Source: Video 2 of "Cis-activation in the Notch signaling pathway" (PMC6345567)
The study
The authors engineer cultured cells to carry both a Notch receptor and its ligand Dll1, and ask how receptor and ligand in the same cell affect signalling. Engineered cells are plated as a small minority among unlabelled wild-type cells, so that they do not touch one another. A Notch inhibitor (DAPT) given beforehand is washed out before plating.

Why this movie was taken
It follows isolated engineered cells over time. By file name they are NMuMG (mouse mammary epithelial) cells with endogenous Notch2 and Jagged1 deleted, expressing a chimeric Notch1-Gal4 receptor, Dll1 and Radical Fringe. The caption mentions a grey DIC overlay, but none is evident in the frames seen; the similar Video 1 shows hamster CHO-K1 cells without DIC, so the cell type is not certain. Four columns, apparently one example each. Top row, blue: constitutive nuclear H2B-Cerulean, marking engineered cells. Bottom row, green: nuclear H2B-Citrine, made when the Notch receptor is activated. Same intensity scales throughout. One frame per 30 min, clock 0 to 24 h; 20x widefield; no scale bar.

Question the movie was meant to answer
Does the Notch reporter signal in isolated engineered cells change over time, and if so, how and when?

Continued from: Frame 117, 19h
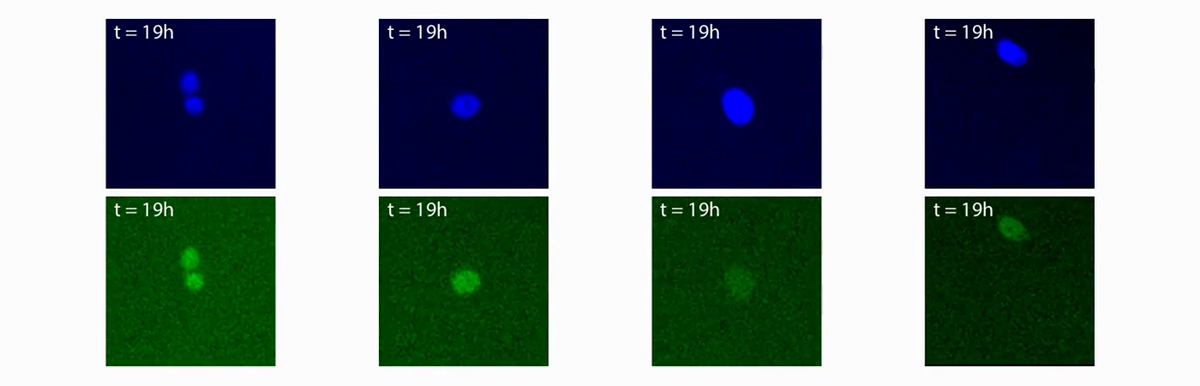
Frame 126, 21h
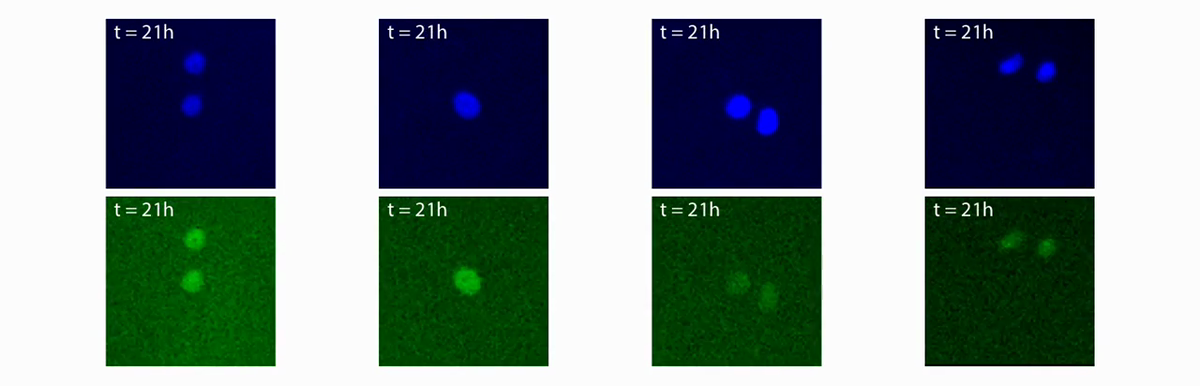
The third and fourth cells divide almost together, leaving only the second as an isolated, undivided cell. At about 20 h the chromatin of both condenses, with H2B-Citrine drawn into a narrow bar, as expected of metaphase; about half an hour later each has two separate sister nuclei. The Citrine flash then fades: the third's daughters are as faint as their mother was, and the fourth's small, bright daughters dim as their chromatin spreads by 21 h. This supports my reading that packing concentrates existing reporter, so neither flash is a Notch surge. Each daughter inherits part of the histone-bound pool, and the summed signal of each pair does not drop below the mother's, as expected if almost all the reporter stays on the chromosomes.

The first cell's daughters move apart and then hold roughly steady, both keeping Citrine. Sister-to-sister Dll1 signalling is now possible in three fields, though their nuclei alone cannot show membrane contact. The second cell, still single, gains a further tenth or so in Citrine without its nucleus shrinking, so reporter production in an isolated cell continues; wild-type ligand is not excluded.

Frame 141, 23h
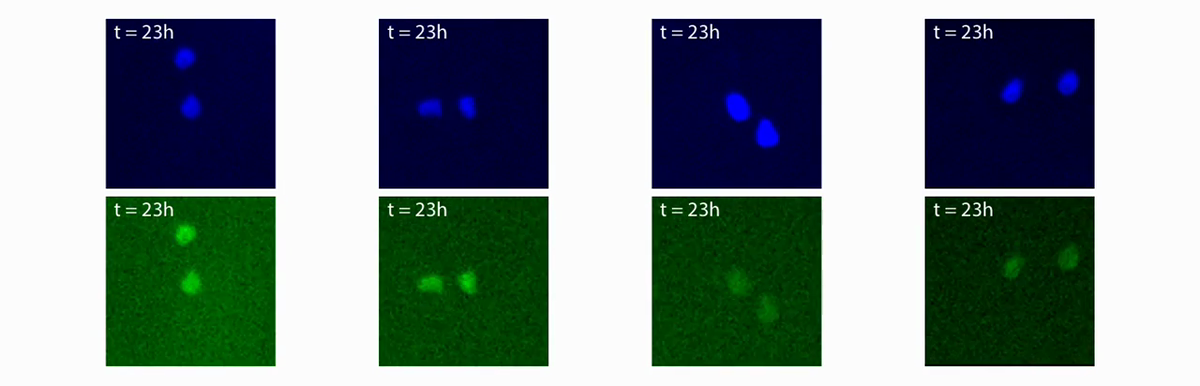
The second cell, the last still undivided, now goes through mitosis while its Notch reporter is well established. Its chromatin condenses into a metaphase-like bar by about 22 h, and within roughly half an hour two sister sets lie side by side, then separate by the end of this interval. H2B-Citrine flares in the bar, without a matching rise in its total, and fades as the daughters' chromatin loosens, leaving both clearly positive. As in the other three cells, this is packing and inheritance of histone-bound reporter, not a burst of receptor cleavage.

No engineered cell is now without an engineered sister, so cis-activation rests on the rise before division. Reporter appeared in all four cells while each was alone, so sister-to-sister Dll1 cannot explain its onset, though wild-type ligand still could.

The earlier daughters show no Citrine jump but a slow climb: the summed signal of the first pair rises by nearly a fifth, and that of the third and fourth pairs by about a tenth. Reporter is therefore still being made, no faster than before division, which gives no sign of a strong boost from the sister. Reporter lag could still hide a late one. The fourth's daughters migrate apart, one reshaping from lobed to oval.

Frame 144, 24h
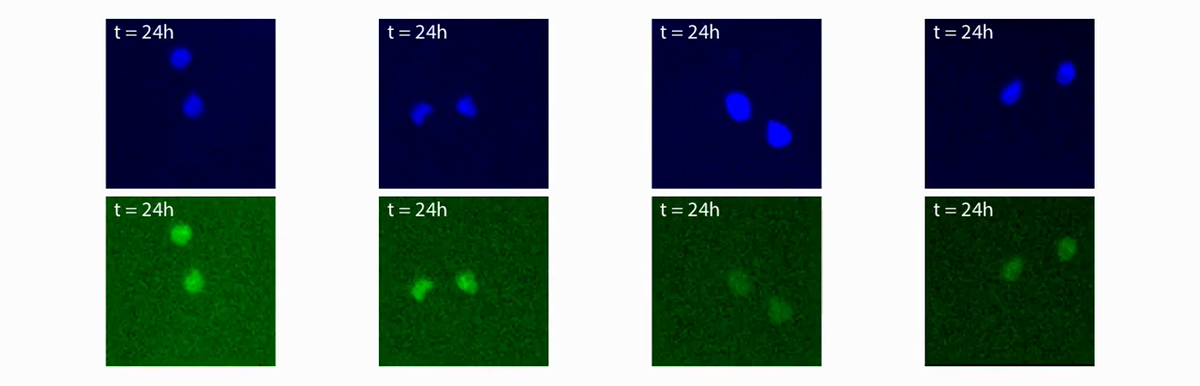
Notch output is sustained at the end of the movie: all eight daughters keep nuclear H2B-Citrine. The gain in this last half hour is within the usual flicker, but it continues a slow climb in the earlier pairs rather than a plateau. The second cell's daughters move slightly further apart, and one nucleus becomes indented as it reshapes after mitosis. Both stay clearly positive, as inherited histone-bound reporter should. The third cell's daughters also separate, probably by crawling, and remain faint despite intense H2B-Cerulean. The first and fourth pairs barely move.

Over 24 h, isolated cells stayed near baseline for about 10 h, switched reporter on at about 11–12 h in three cells and about 15 h in the third, accumulated it while still alone, then passed it to their daughters. Inherited reporter alone would only persist or dilute, so the continued rise in summed Citrine points to ongoing production, whether from continuing cleavage or from Gal4 and messenger RNA already present. The rise before division fits Dll1 activating Notch in its own cell, but excluding ligand from wild-type neighbours would need controls such as engineered cells lacking Dll1.

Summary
Each engineered cell carries Dll1 and a Notch1-Gal4 receptor. Ligand binding should allow ADAM and then γ-secretase cleavage, freeing Gal4 to switch on H2B-Citrine. DAPT washout lets this begin from a low baseline. Through 10 h, single H2B-Cerulean nuclei grew, reshaped and reoriented, probably as cells spread and crawled, while Citrine stayed flat: a trace in the first cell, itself lost from view at times through probable tracking failures, and near background in the others.

Citrine then rose from about 11 h in the first and fourth cells, about 12 h in the second (clear by 14 h) and about 15 h in the third, with onsets good to roughly an hour. It strengthened while every cell was alone. The first cell divided at about 18 h, the third and fourth at about 20 h, and the second at about 22 h. Mitotic chromatin packing briefly concentrated Citrine without a surge in its total, then daughters inherited it. At 24 h all eight nuclei were positive, the third pair weakly, and the summed signal of the three earlier pairs had kept climbing slowly.

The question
Yes: reporter signal rises in isolated engineered cells, after roughly 10 h near baseline. Onset is at about 11–12 h in three cells and about 15 h in the fourth to respond (the third column), with accumulation before division. The 0, 4 and 10 h frames show the low phase; 17 h shows all four single cells positive, the third faintly; 24 h shows inherited and still slowly growing signal.

The movie answers the timing question clearly for these four cells, allowing for tracking gaps in the first, but only partly explains the mechanism. Cis-activation fits, but wild-type ligand is not excluded. Receptor already cut by ADAM during DAPT could also be released after washout, a possibility tested in related CHO-K1 work (PMC11698495); it should act early, so a rise after 11 h argues against it as the main source. In the companion CHO-K1 movie, Citrine climbs within about 3–4 h, so reporter lag alone does not explain the longer silence here, although cell lines differ. Long-lived reporter still hides when cleavage started. Four selected examples cannot show how typical this is.

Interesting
1. The third cell has the strongest Cerulean but the latest, weakest Citrine. Receptor level, ligand balance or reporter copy number could limit output, with excess Dll1 perhaps inhibiting in cis. The mismatch is clear, its cause unknown. Test by measuring receptor and Dll1 in single cells and titrating Dll1.

2. All four cells divide within about 18–22 h, after reporter appears. Plating may have partly synchronised their cycles, and reporter output might depend on cycle phase. The timing is clear, but any link is speculative. Test with a cell-cycle reporter, cycle arrest, and DAPT kept on to see whether division timing changes.

3. Daughters gain an engineered sister, yet in the three pairs followed for more than three hours the summed Citrine climbs at only about 60–75% of the rate before division. Sister signalling may add little, or separation and reporter lag may hide it. Confidence is low, and the second pair is followed for under two hours. Test with longer imaging, a membrane marker, total Citrine per nucleus and a destabilised reporter.

